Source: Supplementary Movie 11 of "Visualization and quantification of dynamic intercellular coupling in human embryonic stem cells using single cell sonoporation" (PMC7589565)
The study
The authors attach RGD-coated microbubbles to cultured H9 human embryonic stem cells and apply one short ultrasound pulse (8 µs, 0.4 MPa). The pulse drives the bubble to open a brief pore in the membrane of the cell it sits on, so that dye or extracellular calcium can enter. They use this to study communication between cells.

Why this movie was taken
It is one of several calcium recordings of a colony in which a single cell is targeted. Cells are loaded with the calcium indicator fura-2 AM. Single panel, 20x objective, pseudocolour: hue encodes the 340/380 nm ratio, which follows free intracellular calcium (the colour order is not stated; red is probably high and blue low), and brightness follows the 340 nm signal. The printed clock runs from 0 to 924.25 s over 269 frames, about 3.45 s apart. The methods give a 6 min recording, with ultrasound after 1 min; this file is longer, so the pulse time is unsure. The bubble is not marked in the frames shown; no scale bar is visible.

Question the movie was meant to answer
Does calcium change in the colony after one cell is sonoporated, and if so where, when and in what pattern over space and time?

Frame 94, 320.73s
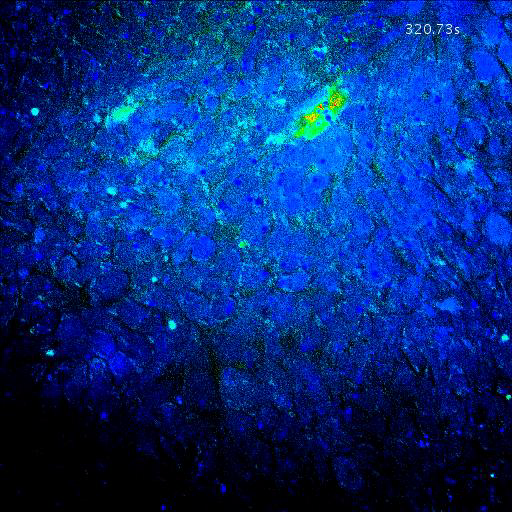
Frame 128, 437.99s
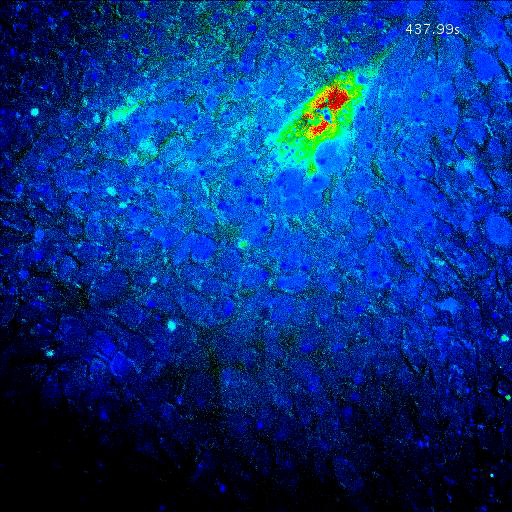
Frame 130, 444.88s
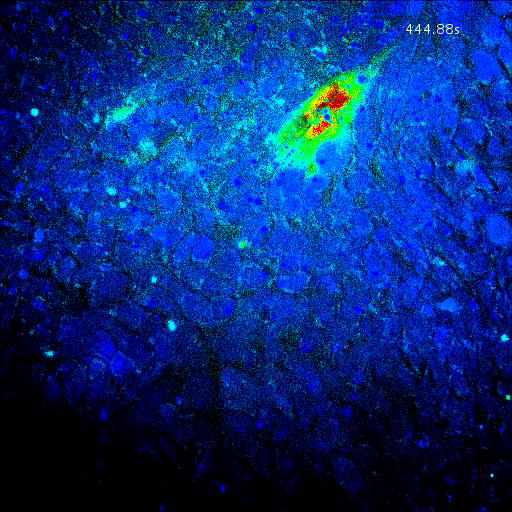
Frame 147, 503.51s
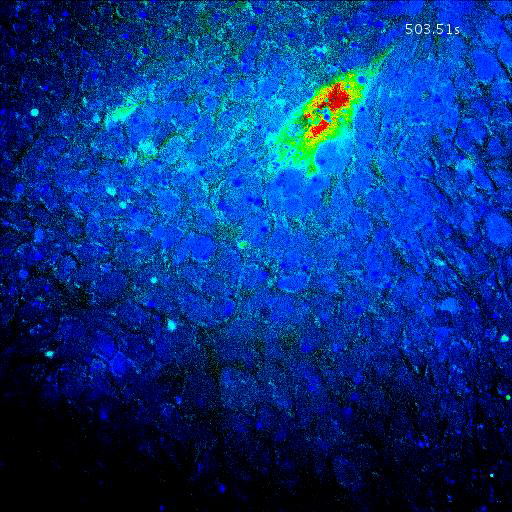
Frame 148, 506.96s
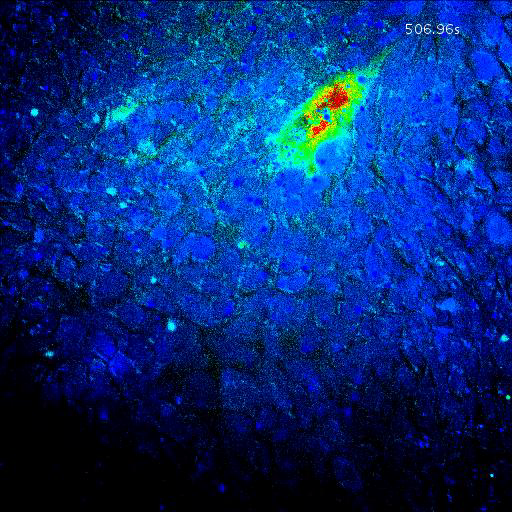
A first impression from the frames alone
Slow, lopsided, short-range calcium relay that stops after a few regions. Frames show one strip rising in the first frame after the pulse. The upper patch follows within about 7 s, the lower segment at about 24 s, the flanks at 35 to 50 s, and the margin and tapering process near 100 s. The rest of the packed colony stays low. The spread is far slower than a regenerative wave and slower than filling of the isolated cell in Movie 7 (about 10 s). Established knowledge: hESCs have functional gap junctions, so a colony could in principle carry a wider signal. Inference: a leaky, non-regenerative supply through a few weakly coupled cells, with neighbours' pumps setting the limit. One large cell with restricted compartments is an alternative.

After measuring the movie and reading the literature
Slow, one-sided calcium spread that stops locally
In one recording, after a bubble opened a hole in a human stem cell, high calcium filled adjoining patches one after another over about two minutes and then stopped; the paper already shows this recording as its asymmetric calcium wave, and it remains untested whether the patches are separate cells.

What cannot be settled comes first. This is one event in one movie, without a membrane marker or blocker, so the cause, the route and even the number of cells involved are untested.

What is seen is clear. The first change is abrupt, in frame 89, and the bubble marked in Fig 9B maps into the strip that lights up first. Ten of ten measured regions then rise in sequence: upper patch 17 s to half-rise, lower segment 24, flank, tip and lower-mid 31-41, spot 59, process, lobe and right flank 86-93. The active area grows from about 211 to 1,715 µm2, stops by about 140 s and holds to about 280 s. In the ring just outside, none of 2,533 pixels rises by more than 0.1.

Three other movies were opened. The isolated cell of Movie 7 fills in one or two frames, Movie 10 gives a fast round wave, and Movie 9 has a slow local pair among fast cells. So a slow local spread recurs in one of three.

The mechanism is less secure. Delays of 60-90 s over about 20 µm, separate recoveries and a strip the size of the paper's assumed cell favour several weakly coupled compartments. Against this, sharp timing steps occur on only 16 of 36 rays, they follow visible borders weakly, rise and decay do not define the same blocks, and the late averaged frames look like one spindle round a possible nucleus. I put several compartments at 55% and one large cell at 30%.

The 'leaky, non-regenerative supply' runs into a measurement. The upper patch exceeds the strip in 180 of 180 frames and the lower segment in 137 of 180, even using only the strip's bright pixels. A passive donor cannot do that, so these patches probably have their own source: store release or a second opening. Display saturation and widefield overlap remain caveats. Pumps as the limit are untested.

The paper already publishes this recording as its asymmetric wave, slower than symmetric ones, with a gap-junction reading, and does cell-by-cell delays on Movie 9 in Fig 8. Persistent near zones and stopping waves are known in other cells. Left over are this event's regional timing, arrest and overshoot.

One warning: Fig 9F's time axis is about 2.5 times shorter than the movie clock, and the '300 s' panel resembles the last frames. Speeds are uncertain by that factor; order and arrest are not.

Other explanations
1) One large flat cell with restricted compartments, about 30%. FOR: at frames 121-180 the hot area looks like one spindle with a tapering process round a disc that could be a nucleus; 20 of 36 rays lack a sharp step; weak match to borders; lower and upper patches share a rebound near 486 s. AGAINST: 60-90 s delays over about 20 µm, flat late plateaus, separate recoveries, fast filling in Movie 7 (1 cell).
2) Bubble opened strip and upper patch together, about 25%; can hold alongside either reading. FOR: upper patch rises within one frame and always exceeds the strip. AGAINST: one bubble marked, lying in the strip. Untested: no PI entry image for this event.
3) Extracellular ATP, about 5%. AGAINST: limited edge, quiet contacting ring (0 of 2,533 px above 0.1). Not tested by blockers.
4) Glare or threshold halo, below 5% as the whole account. AGAINST: half-rise normalised to each region's own peak differs by 90 s. Blur probably explains the left flank's instant +0.04 and some ring signal.
5) Clock error: changes speeds, not order.

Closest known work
Nearest: PMC7589565 (source, opened): same recording, same gap-junction reading, asymmetric and slower. Left as new: only region timing, arrest and overshoot for this one event.
PMC5640625 (opened, passages): mechanically touched astrocytes show a persistent near zone assigned to gap junctions and abolished in calcium-free medium, plus a transient ATP-driven far zone; same persistent local zone, but quicker and with a distal wave.
PMC7771078 (opened, passages): ablated heart cell, sequential cell-to-cell calcium flow, gap junctions argued; about 2 s across a small cluster.
PMC13738708 (opened, abstract-length record only): endothelial wave that slows and stops at about 197 µm; first ring blocked by carbenoxolone, beyond it ATP; same arrest, larger, ATP-driven.
PMC4980486 (search listing only, not opened): slow long-range IP3-receptor waves in fly discs.

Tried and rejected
Square-root (diffusion) law: area near linear (r 0.995), log-log slope 0.60, not diagnostic. Sharp cell-border steps everywhere: rejected, 16 of 36 rays only. Steps on visible borders: weak (r 0.14, p 0.026; dark lines p 0.19). Rise and decay define the same blocks: weak (ARI 0.18-0.19). Late hottest area is the original strip: overlap 0.40. Overshoot due to strip dimming: rejected, persists in its bright half. Splices, repeats, drift as causes: rejected. Raw 340/380 not recoverable. Seven of ten other movies not opened.

